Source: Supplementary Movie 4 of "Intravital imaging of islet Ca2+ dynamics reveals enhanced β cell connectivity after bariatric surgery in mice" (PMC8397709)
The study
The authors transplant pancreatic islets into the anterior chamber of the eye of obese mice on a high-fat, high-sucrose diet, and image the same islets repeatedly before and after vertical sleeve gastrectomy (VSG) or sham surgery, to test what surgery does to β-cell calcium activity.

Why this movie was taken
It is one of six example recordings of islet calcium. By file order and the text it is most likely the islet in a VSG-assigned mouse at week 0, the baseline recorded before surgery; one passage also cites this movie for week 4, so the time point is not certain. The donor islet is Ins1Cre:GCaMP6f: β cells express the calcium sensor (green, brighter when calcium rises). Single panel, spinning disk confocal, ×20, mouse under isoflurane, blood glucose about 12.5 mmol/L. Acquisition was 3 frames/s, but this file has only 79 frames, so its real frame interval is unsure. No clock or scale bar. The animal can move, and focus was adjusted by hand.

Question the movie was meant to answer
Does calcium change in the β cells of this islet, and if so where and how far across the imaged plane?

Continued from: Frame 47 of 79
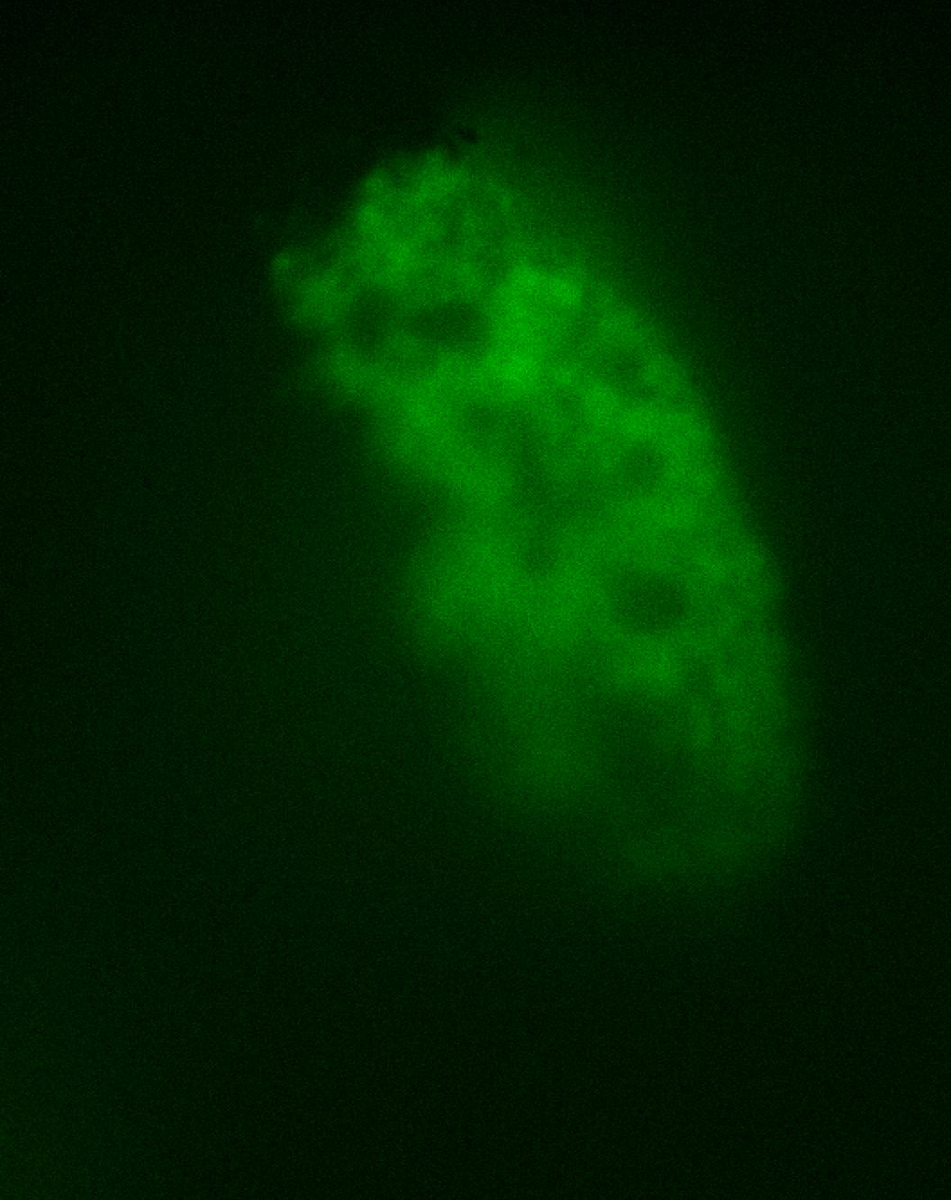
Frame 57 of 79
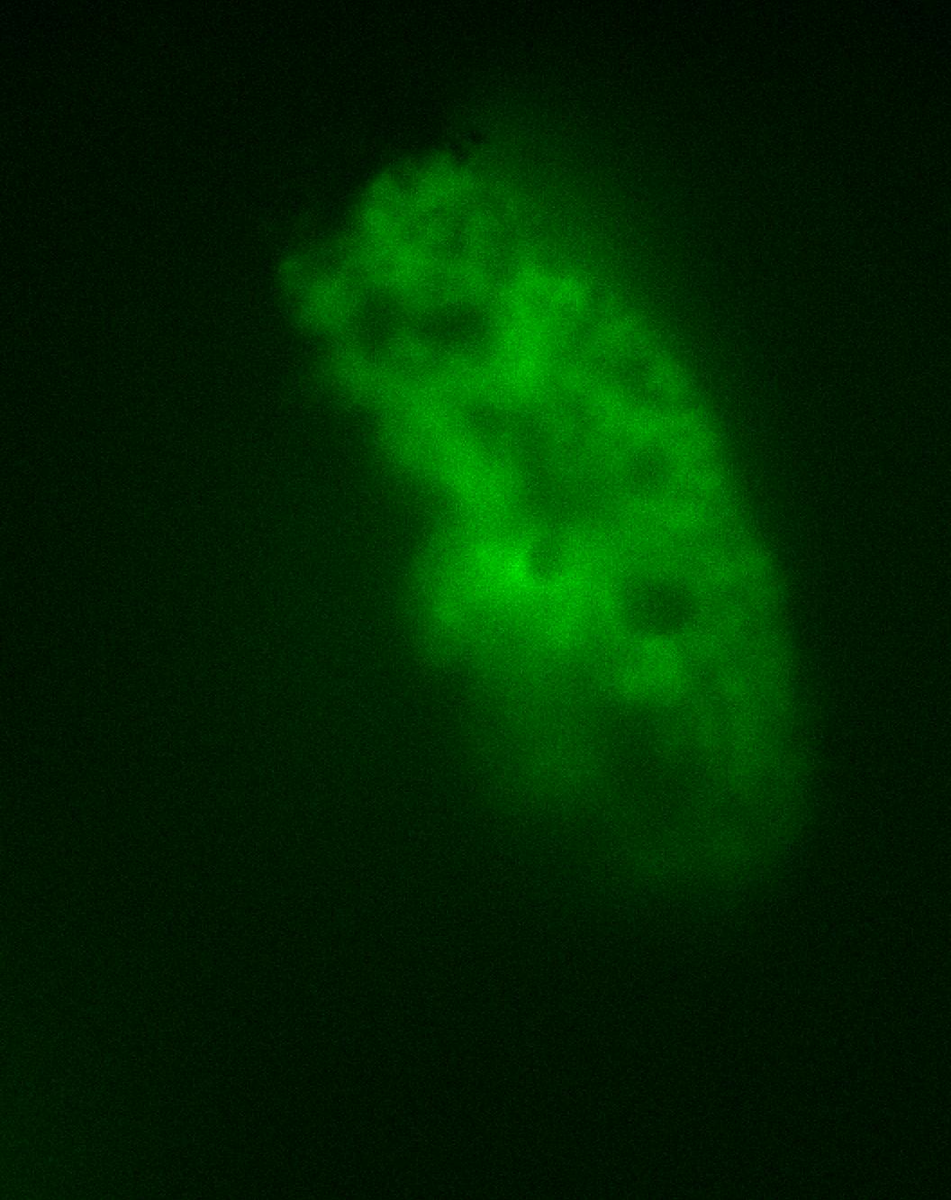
A second group of β cells has now raised its calcium, this time in the concave middle flank, which stayed out of the first event. The flank is essentially quiet through frame 53, and at frame 54 the cells around the small gap beside it are just above their resting range. A breath blurs frame 55, but by 56 the gaps are sharp again and those same cells are clearly brighter, by more than a third. This passes the test set at frame 5, so calcium entry is the better reading. Voltage-gated channels have probably opened as these cells depolarised.

By frame 57 the focus is stronger, and cells along the flank toward the near end are also brighter, as is a small patch beyond the large round gap. The event therefore grows outward from the small gap, probably recruiting neighbours through connexin 36. It already covers about as much of the plane as the first event did. The convex edge, the first cluster and the far end show no clear rise.

The flank cells were therefore excitable and not on a saturated plateau. Separate regions firing at different times suggest patchy coordination in this plane.

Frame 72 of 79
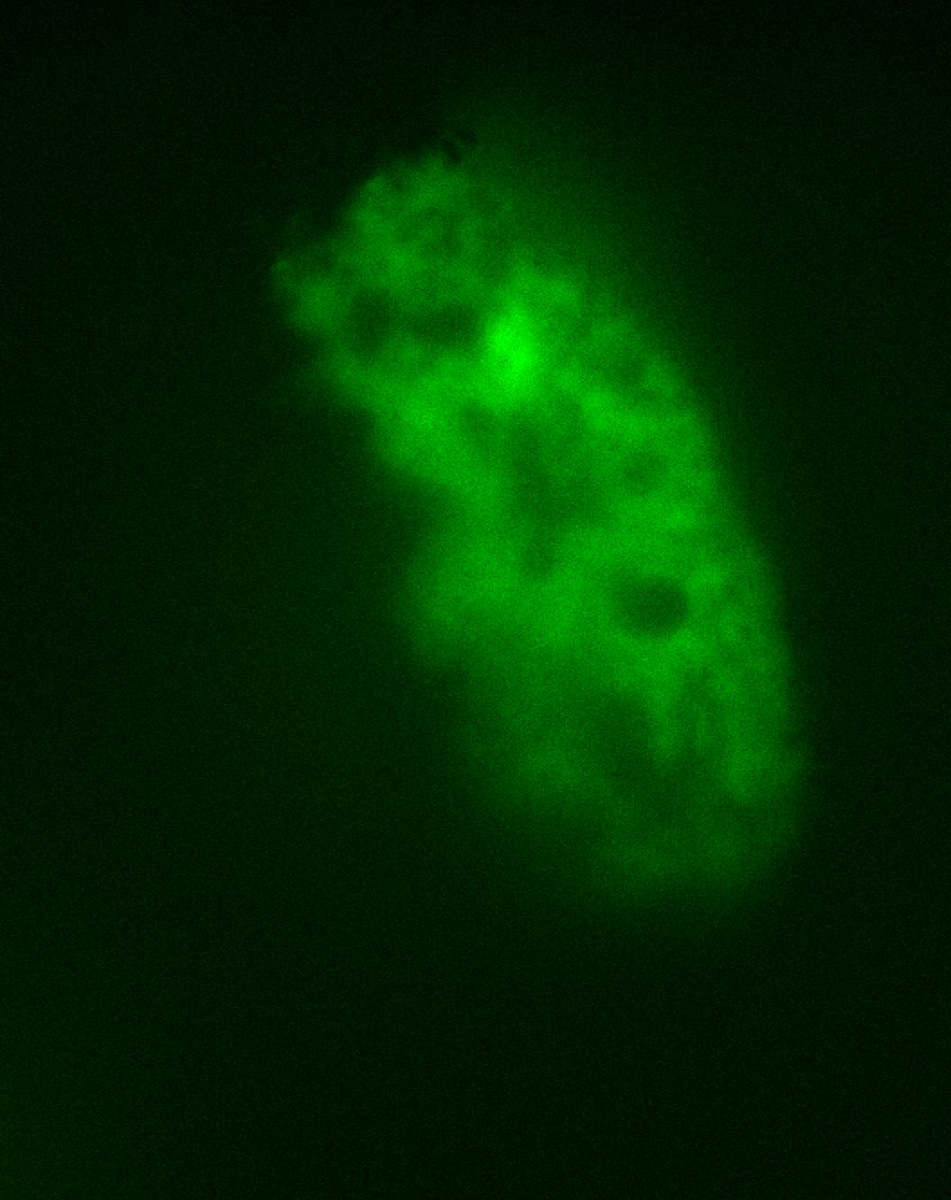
The islet's β cells have now fired a broad calcium wave, reaching well beyond the two earlier local events, and it is already subsiding. From the small gap in the flank, the rise spreads both ways: toward the near end and past the large round gap by frames 59-61, into the first event's cluster and spot and the convex edge by about 62, and into the far end by about 65. The sensor-free gaps stay dark between breaths, so refocusing does not explain it. The ordered delay fits spread through connexin 36, though a source below the plane remains possible.

At its widest, most of the islet in this plane takes part. The dim far end gains little absolute signal, but rises about 35-40% over its own rest, much like the convex edge. The near tip, though in focus, does not respond. The cluster and convex-side spot become brightest of all and saturate the display, so their true peak is unknown.

The flank weakens by 69-70 while the cluster is still at its ceiling. By 72 flank and cluster have both dropped sharply, the cluster still standing out, but the far end stays near its peak, so repolarisation and calcium clearance also come late there. Because most of the plane could rise and fall, the early quiet was probably a low-calcium phase. My "patchy coordination" reading needs widening: this islet also makes near-plane-wide events.

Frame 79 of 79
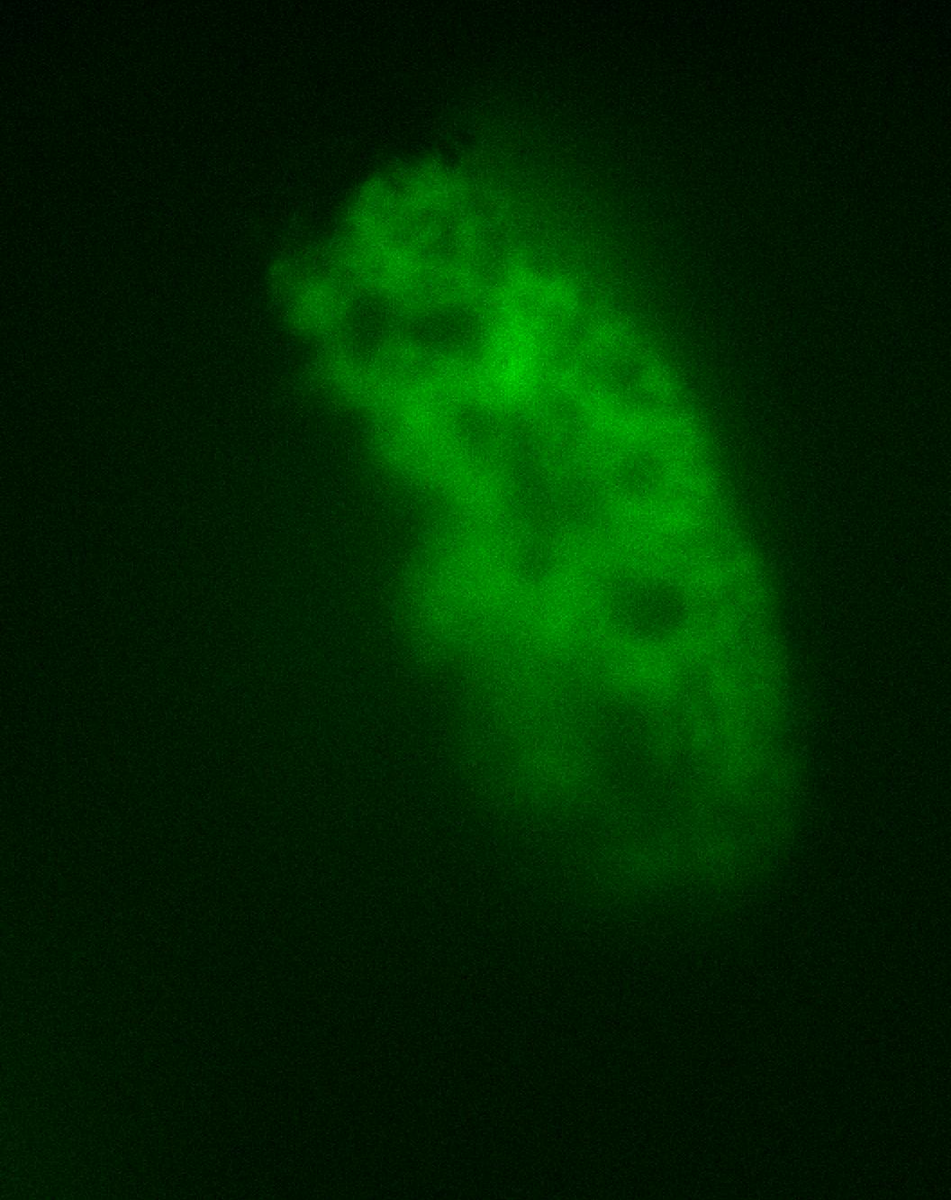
The β cells are finishing the broad event and settling back toward their quiet state. The far end falls last: it holds its raised calcium through about frame 74, after the flank and convex edge have lost most of theirs, and drops to half only around 77-78. It also joined the wave late, so the recovery there follows the order of the rise. The cluster at the inner end of the elongated gap lags its immediate neighbours only slightly. It still stood out at frame 72, but dims through 75 and nearly blends into its band by 79. Its larger signal at 72 may reflect a larger calcium load or slightly later repolarisation. Pumps then clear the calcium. The gaps are sharp at both ends of the interval, so the breath at frame 76 does not explain these losses, although the far end is blurred enough that depth may contribute a little.

Most responding cells end about a tenth above their level before the event, so recovery is not quite complete. No new rise follows before the recording ends. Calcium in this islet therefore does change, first in a local episode and then in a flank rise that grew across most of the plane. With one broad event and an uncertain frame interval, neither its regularity nor its period can be judged.

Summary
Glucose metabolism in β cells closes K-ATP channels, depolarises the membrane and opens voltage-gated calcium channels. Connexin 36 can pass depolarisation to neighbours, and pumps then clear the calcium. GCaMP6f reports that cycle here.

The islet stayed quiet through frame 22, apart from brief shifts in depth every five to six frames, probably breaths. At frame 23 a small cluster at the inner end of the elongated gap and a spot toward the convex edge raised their calcium together, to about 60% above rest by 31. Both were falling by 33 and near their neighbours' level by about 40. A second rise began around the small gap in the concave middle flank at about frame 54, was clear by 56, and spread both ways: to the first cluster and the convex edge near 62 and the far end near 65. The flank, band and cluster fell mostly between 69 and 73, and the far end only around 75-78. At 79 most responding cells were still about a tenth above their earlier level. At 3 frames/s the file would span about 26 s, with about 33 breaths per minute, but that interval is unconfirmed.

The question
Yes. β-cell calcium changes, and in this plane it reaches from a few cells to most of the islet. The local event runs from frames 23 to about 35 and takes in at most about a fifth of the islet area. The flank rise is clear at 56-57, and by 65-69 roughly 85% of the area is at least 10% above rest, a figure that scattered light may inflate. The far end is dim but rises about 35-40% over its own level, much like the convex edge; the near tip stays silent although it is in focus. The cluster follows the flank by about five or six frames and the far end by about nine, which supports spread, although a source outside the plane could give the same order. The movie answers whether and where clearly, and how far only partly: one plane was imaged, focus varies, and there is one broad event. It cannot show any effect of surgery.

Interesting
1. The first active cluster did not lead the broad event; the flank did. The first event also stayed local, while the second became a wave. Initiation may shift between regions instead of belonging to fixed pacemaker cells. In isolated islets imaged in 3D, the wave axis changed between oscillations in 57% of islets (PMC11820133), and engrafted islets exposed to hyperglycaemia show incomplete, abortive waves (PMC11996457, abstract). Confidence is moderate, since cells outside the plane could lead. Long volumetric recordings could map each event's origin, and silencing early cells optically would test their role.

2. The wave falls in a different pattern from its rise. The flank and band rise five or six frames apart but reach half-fall within a frame or two of each other, while the far end lags at both ends. Repolarisation may be shared through strong coupling in the middle and delayed toward the far end. Confidence is low to moderate, because a breath falls at frame 71, the cluster's peak is clipped by display saturation, and the far end is poorly focused. Faster, motion-corrected imaging, with and without connexin 36, would test this.

3. The first cluster and its partner spot respond in both events and are the brightest cells of the second, while the near tip joins neither in any clear way. The responding cells may be more excitable or better coupled, and the tip cells less so. Confidence is moderate for the behaviour and low for the cause, since saturation hides the cluster's true peak. A calcium-insensitive reference fluorophore would correct for sensor amount, and raising glucose further would show whether the tip can respond at all.

